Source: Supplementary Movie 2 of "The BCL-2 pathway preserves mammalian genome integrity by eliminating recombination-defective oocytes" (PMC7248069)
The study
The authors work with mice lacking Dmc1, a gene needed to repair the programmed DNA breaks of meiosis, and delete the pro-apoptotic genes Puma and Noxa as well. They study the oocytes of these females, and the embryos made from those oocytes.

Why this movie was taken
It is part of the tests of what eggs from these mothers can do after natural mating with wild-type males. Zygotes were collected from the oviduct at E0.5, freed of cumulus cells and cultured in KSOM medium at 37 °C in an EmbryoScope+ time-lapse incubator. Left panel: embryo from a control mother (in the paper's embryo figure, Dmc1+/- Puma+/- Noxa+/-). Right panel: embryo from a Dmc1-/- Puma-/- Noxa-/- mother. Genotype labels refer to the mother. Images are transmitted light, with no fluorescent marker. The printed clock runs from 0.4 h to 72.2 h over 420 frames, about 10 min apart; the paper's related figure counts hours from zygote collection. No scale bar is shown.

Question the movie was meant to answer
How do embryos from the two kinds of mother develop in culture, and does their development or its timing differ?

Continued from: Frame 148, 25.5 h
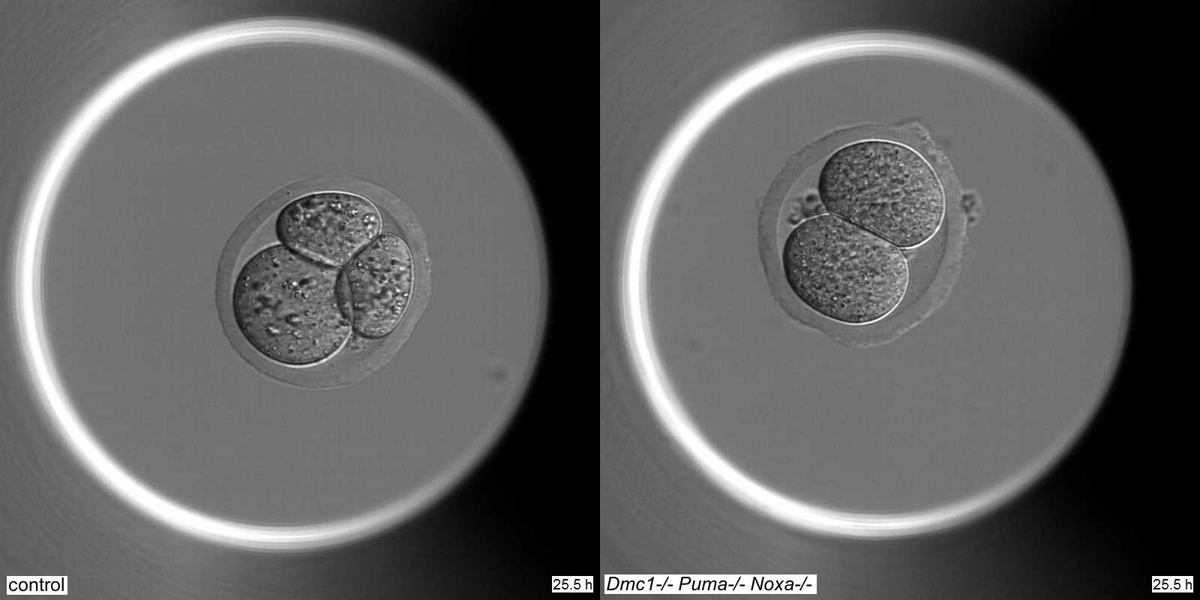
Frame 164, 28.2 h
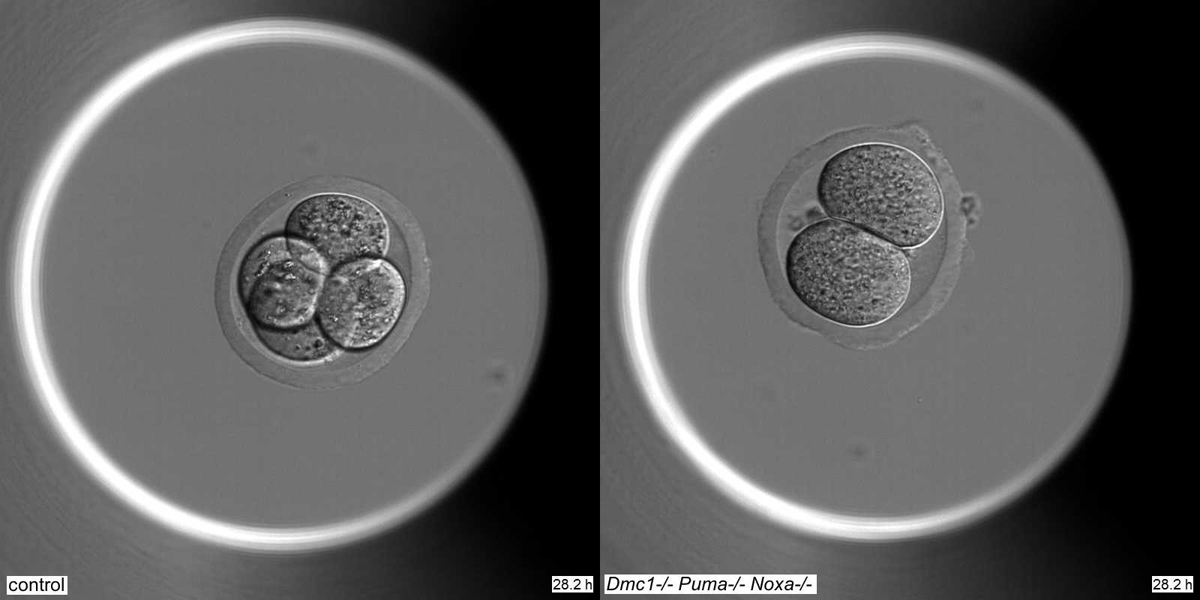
The control embryo has reached the four-cell stage: its remaining large blastomere divides between 25.5 and 25.7 h, only about 0.7 h after its sister. The two second cell cycles therefore lasted about 21 and 22 h, a modest spread for sister blastomeres. The new daughters overlap at different depths, while the earlier pair lies more side by side, so the two divisions were probably oriented differently. In mouse embryos, such divisions often produce a compact, roughly tetrahedral arrangement.

After this fast cleavage, change is slow: over two hours the four cells round up and slide slightly over one another, probably as the cortex relaxes and contacts readjust. Their outlines stay distinct, so this is cell packing, not compaction.

The embryo from the mutant mother remains at two intact, smooth blastomeres, about 18 h after its first cleavage. It is still within a control-length second cycle, so the wait does not yet show an added delay. Small shifts at its cleft and in the adjacent fragments could simply be a slight turn.

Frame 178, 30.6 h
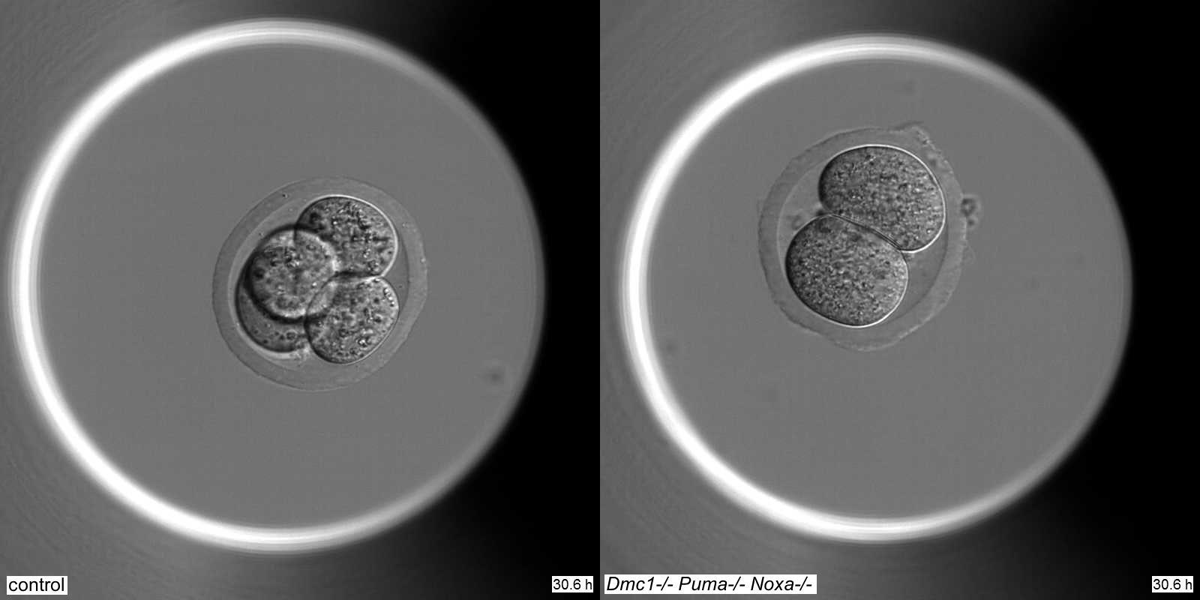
The control embryo is repacking its four blastomeres toward a more compact, roughly tetrahedral arrangement. Over 2.4 h one cell slides steadily toward the centre and comes to overlie parts of the other three, while a neighbour swings outward and comes into sharper focus, probably changing depth. The zona stays almost still, so the cells are turning or sliding inside it rather than the whole embryo rolling. Cortical tension and cadherin contacts probably favour such packing, because it gives each cell more neighbours, though a tilt of the whole cluster could contribute. No cell divides, and the rounded outlines show that compaction has not begun.

The embryo from the mutant mother still has two intact blastomeres with no furrow. They are now about 20.5 h past their first cleavage, just short of the control's second cycles of 21-22 h. Division in the next couple of hours would mean the lag came from the first cycle or fertilisation; a longer wait would point to a slower second cycle.

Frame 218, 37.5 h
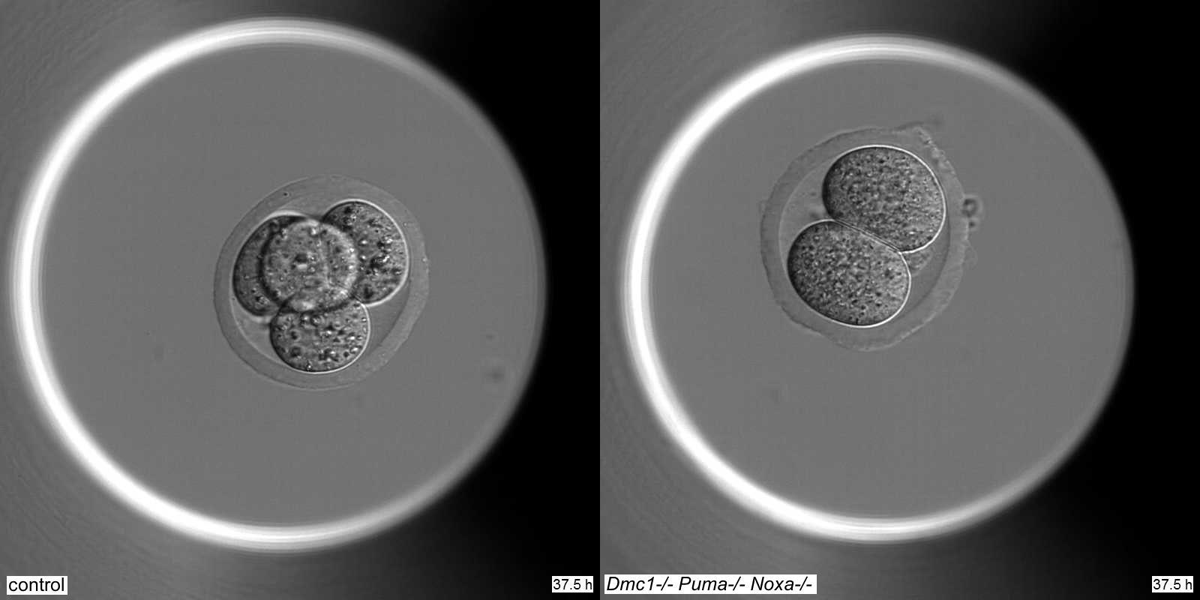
The embryo from the mutant mother is now overdue for its second cleavage. Its two blastomeres are still undivided about 27.5 h after they formed, at least 5 h beyond the control's 21-22 h cycles, so late fertilisation alone no longer explains its lag. Late genome activation or a G2 checkpoint responding to DNA damage or replication stress could be holding the cells out of mitosis; chromosome imbalance could contribute, but none is visible. Both cells stay smooth, free of blebs and close to their earlier size, so this looks like prolonged interphase or early arrest rather than death. One pair cannot establish a genotype effect.

The control remains at four cells, about 12-12.5 h after those divisions, still reasonable for a third cycle. Its blastomeres slide gradually until about 34 h, hold nearly steady, then shift again after 36.3 h, leaving one cell over the junction of the other three. This completes the roughly tetrahedral packing, with outlines still round and uncompacted. Its coarser vesicles may reflect organelle clustering or focus.

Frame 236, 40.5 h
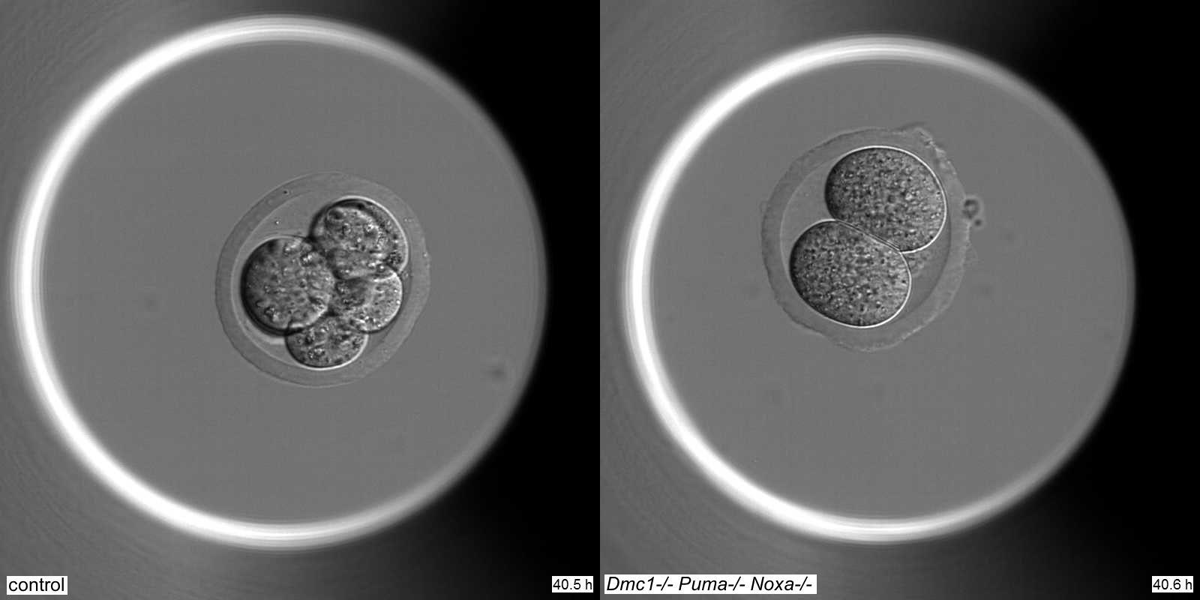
The control embryo has started its third round of cleavage. Two of its four blastomeres divide together between 37.8 and 38.0 h, giving probably six cells, though overlap makes the count uncertain. Two pairs of smaller daughters now sit beside cells that still look full-sized. Their third cycle took about 12-13 h, far shorter than the second, as is usual once the long two-cell stage has passed. The dividing cells had the most conspicuous coarse vesicles at 37.5 h, so organelle clustering near mitosis may have contributed. Over the next 2.5 h the daughters round up and slide apart, and the large overlying cell shifts off the centre. Outlines remain distinct, so the embryo is repacking rather than compacting.

The embryo from the mutant mother remains at two smooth blastomeres, now 30-31 h after they formed and at least 8 h beyond the control's second cycle. No furrow, rapid shrinkage or fragmentation appears. Two-cell arrest grows more likely, with the cells apparently intact, but a very slow cycle remains possible.

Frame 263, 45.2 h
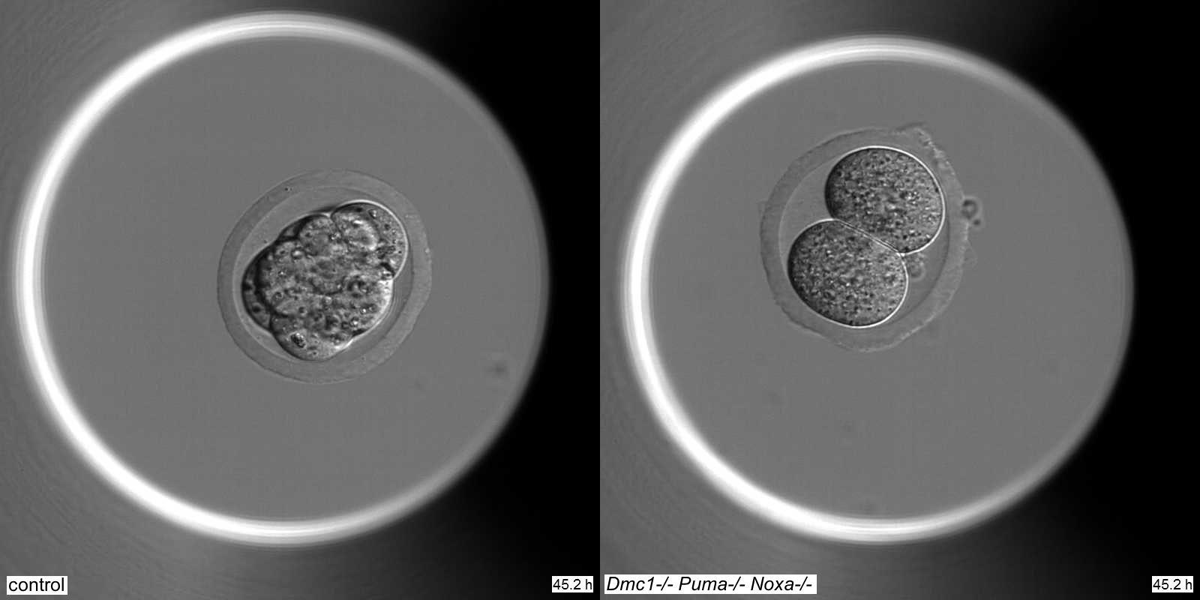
The control embryo probably reaches eight cells and then begins compaction, turning loosely packed blastomeres into a cohesive, epithelium-like mass. Its conspicuous large blastomere is replaced by smaller daughters between 40.5 and 41.4 h; overlap hides the exact count. The cells are still round then, but their contacts spread from about 42.8 h, and by 45.2 h most internal borders are hard to trace. In other mouse embryos, E-cadherin holds these contacts while cortical actomyosin tension at the free surface pulls cells together, and the outer cells polarise, preparing for trophectoderm formation. Here compaction is incomplete: cells at the edge still bulge.

The embryo from the mutant mother stays at two smooth blastomeres about 35 h after they formed, at least 12.5 h beyond the control's second cycle. This strengthens the case for two-cell arrest without overt death. Its vesicles look slightly coarser, perhaps through organelle clustering or focus, but cannot reveal whether genome activation or a DNA-damage checkpoint has failed the cells.

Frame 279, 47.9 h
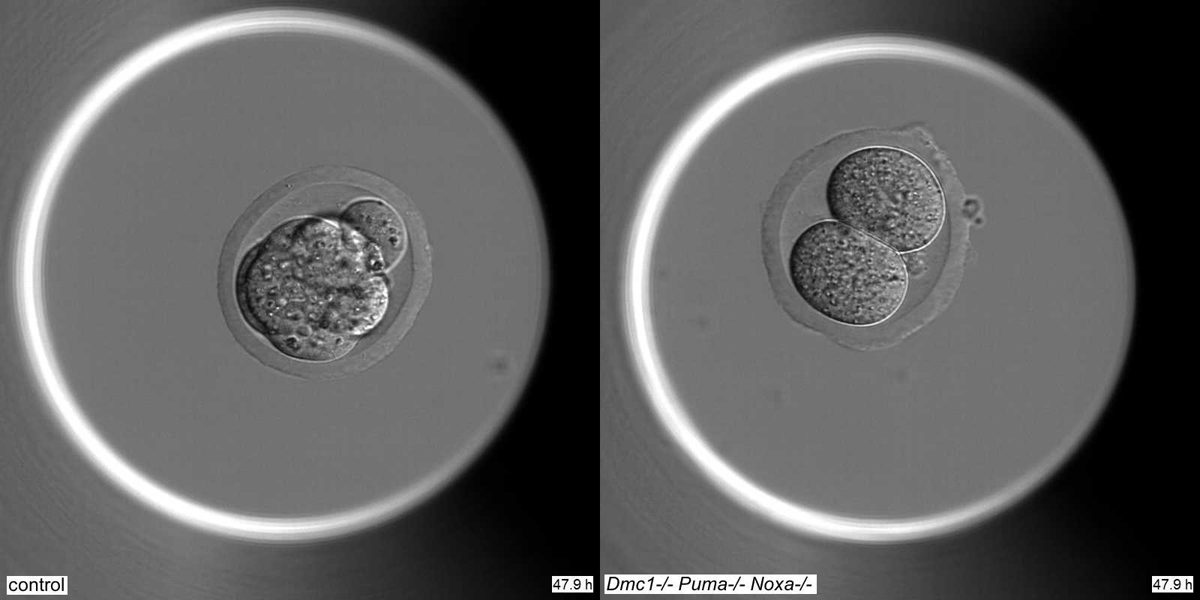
The control embryo is continuing to compact, but unevenly: most blastomeres are being drawn into one rounded mass while one cell stays outside it. Up to 47.4 h change is slow, and a cell at the edge bulges more clearly at about 47 h. By 47.9 h the main mass has a smoother, rounder outline, and the flattened cell along its side has become a thin rim. Spreading cell contacts and cortical tension could pull the cells together this way, though a turn of the cluster may add to so quick a change. The outlying cell keeps a rounded outline and a cleft against its neighbours. It may be compacting late, rounding for mitosis or being excluded; no furrow appears.

The embryo from the mutant mother remains at two smooth blastomeres about 38 h after they formed, at least 15 h beyond the control's second cycle. Their stable size and intact outlines still favour arrest without overt death. Two-cell arrest can follow defective genome activation, chromosome imbalance or DNA damage, which these images cannot distinguish.

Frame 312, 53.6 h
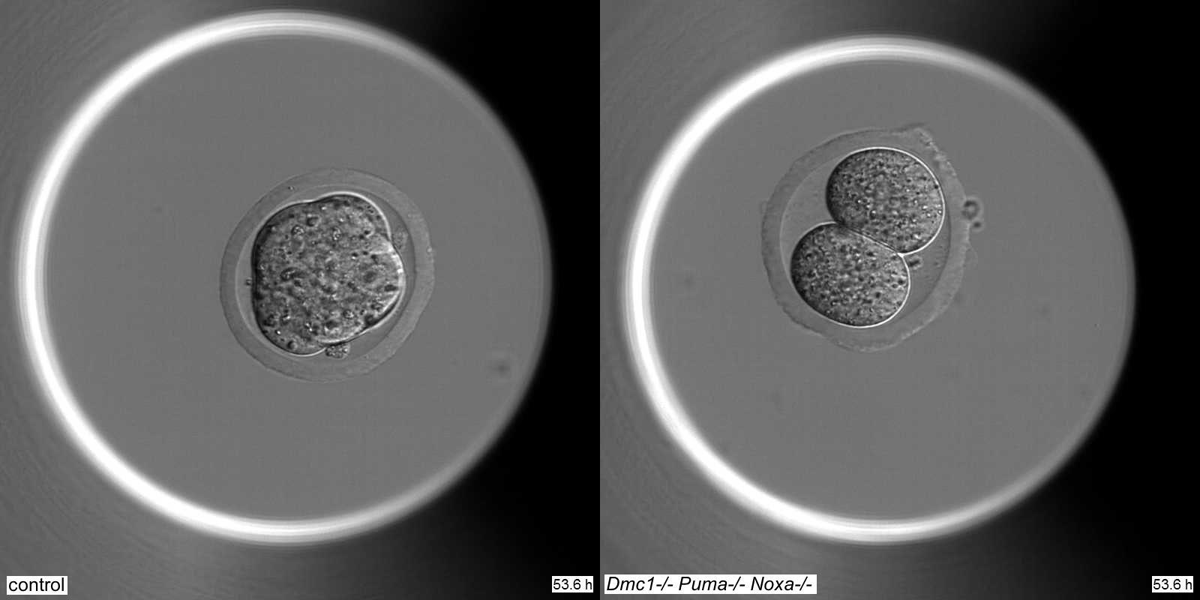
The control embryo completes a fuller compaction after passing through a transiently looser state, probably its fourth round of cleavage. Between 48 and 50 h, cells bulge at several points on its surface, including two rounded ones where a single outlying cell had been. Mouse blastomeres round up and partly loosen their contacts for mitosis, and the timing suits the 8- to 16-cell transition, but overlap hides furrows and cell counts. From 50.6 to 51.7 h the bulges are drawn in, and by 52.7 h cell borders have largely disappeared into one mass, probably through renewed cadherin adhesion and cortical tension. This makes lasting exclusion of the outlying cell unlikely. No blastocyst cavity is visible yet.

The embryo from the mutant mother remains at two intact blastomeres about 44 h after they formed, at least 21 h beyond the control's second cycle, so arrest is now the strongest reading. Their vesicles look coarser, perhaps from organelle clustering in ageing cells. The fragments beside the cleft turn smaller and denser after 51.7 h, consistent with further polar-body breakdown.

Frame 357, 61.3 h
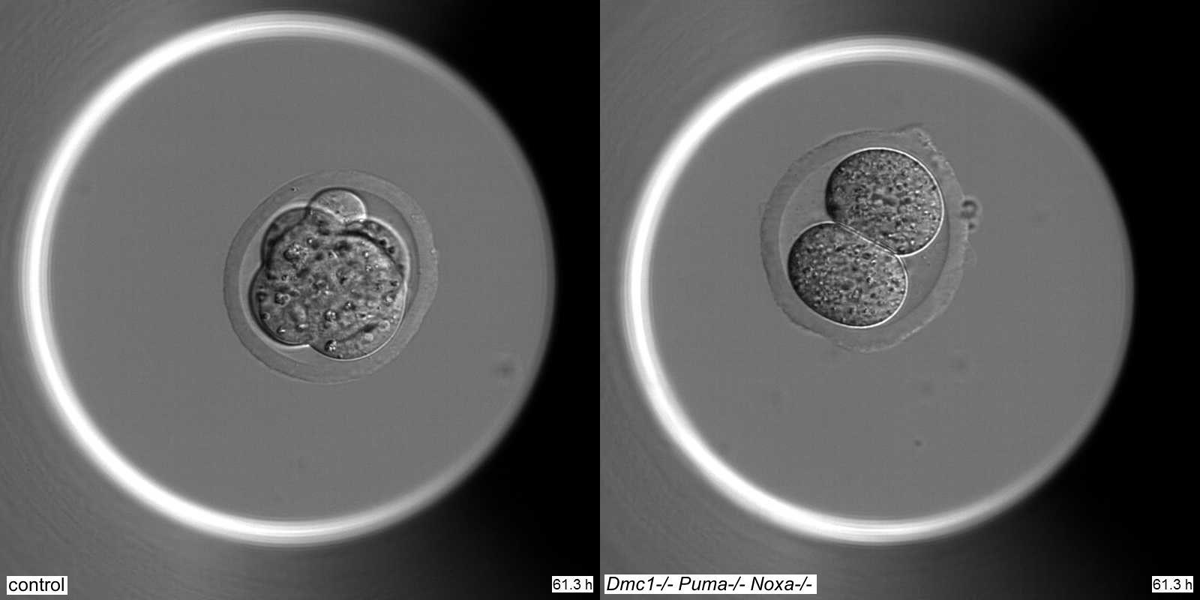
The control embryo loosens again after peak compaction, probably as its cells enter a fifth round of cleavage. It is one mass with a shallow lobe or two until about 57 h, then a pale, vesicle-poor cell starts to bulge by 57.7 h, and clefts open between several rounded cells from 58.7 h. The pale cell first swells into a broad dome, sinks to a shallow cap by 61.0 h, and within ten minutes stands out as a narrower, rounder cell about a third of the zygote's width. A division would explain so quick a replacement by a smaller cell, and the size is close to that of a 32-cell-stage blastomere, but a turn of the cluster is possible and no furrow is resolved. The fourth round was probably at 48-50 h, so a roughly 10 h cycle would suit the 16- to 32-cell transition. Lasting exclusion of the pale cell also remains possible. No cavity is visible; in mouse embryos it usually opens around the 32-cell stage, as trophectoderm pumps ions and draws in water.

The embryo from the mutant mother remains at two intact blastomeres about 51 h after they formed, further supporting arrest. Their vesicles look coarser and more refractile, perhaps through ageing or focus. Absence of death need not reflect the maternal deletions: mouse zygotes do not answer DNA damage with apoptosis, whose typical features have not been seen before the morula (PMC3576397), and the father supplied working Puma and Noxa, whose expression here is unknown.

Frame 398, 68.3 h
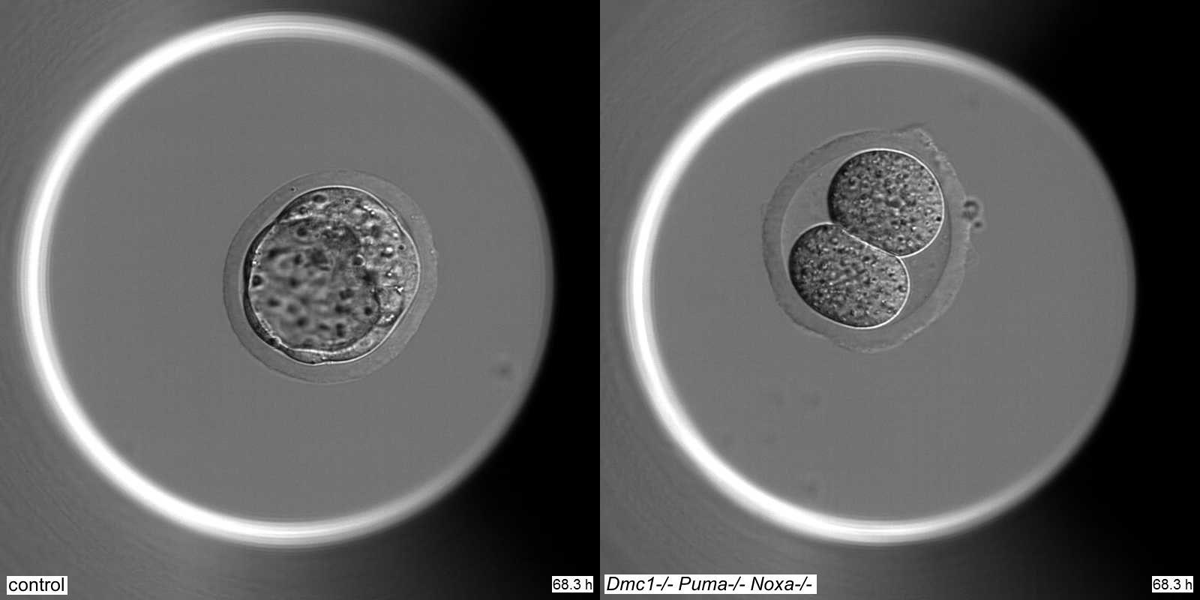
The control embryo becomes a blastocyst, as its outer cells probably seal into trophectoderm and pump fluid inward. The pale bulging cell flattens against the mass by 63.6 h, so it was not lastingly excluded. Other small cells bulge at 63.6-65.9 h, fitting continued division and repacking. A curved inner boundary is faintly traceable at 65.9 h and clearer by 67.1 h; by 68.3 h it outlines a large eccentric cavity. Blurred cells across it are probably the trophectoderm wall at another depth, while the thicker crescent on one side may include the inner cell mass. In mouse trophectoderm, Na+/K+-ATPase drives water inward and tight junctions retain it. The embryo now nearly fills its zona, but the shell has not visibly stretched, so expansion is early.

The embryo from the mutant mother remains two intact blastomeres about 58 h after they formed. Their vesicles look coarser and fine bright granules fewer, perhaps from organelle clustering or focus. With the control cavitated, two-cell arrest is hard to doubt in this embryo, though its cause stays unseen.

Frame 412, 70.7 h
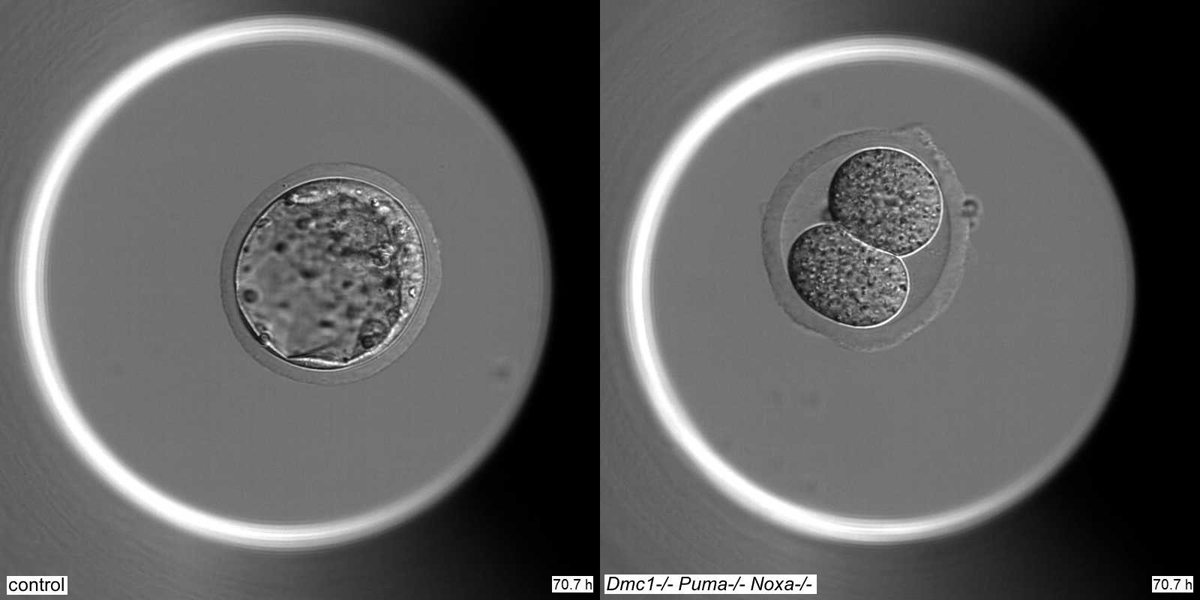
The control blastocyst is expanding, as fluid entering its cavity probably turns into outward pressure against the zona. The embryo rounds up and closes most of its remaining perivitelline space by about 69 h, then keeps enlarging without a visible collapse, ending roughly 7-9% wider. The zona becomes thinner and its outer diameter grows by a few per cent, so the shell is now being stretched. This steady gain means the trophectoderm holds fluid well, which fits working tight junctions. Its cells flatten into a thin wall around the cavity, while the thicker, granular region on one side probably includes the inner cell mass. Rounded bodies near the cavity edge after about 70 h could be cells rounding for mitosis or cell fragments. Hatching has not begun.

The embryo from the mutant mother remains two smooth blastomeres about 61 h after they formed, with no furrow or sustained shrinkage. Only its vesicle pattern shifts slightly, so it stays arrested without overt breakdown.

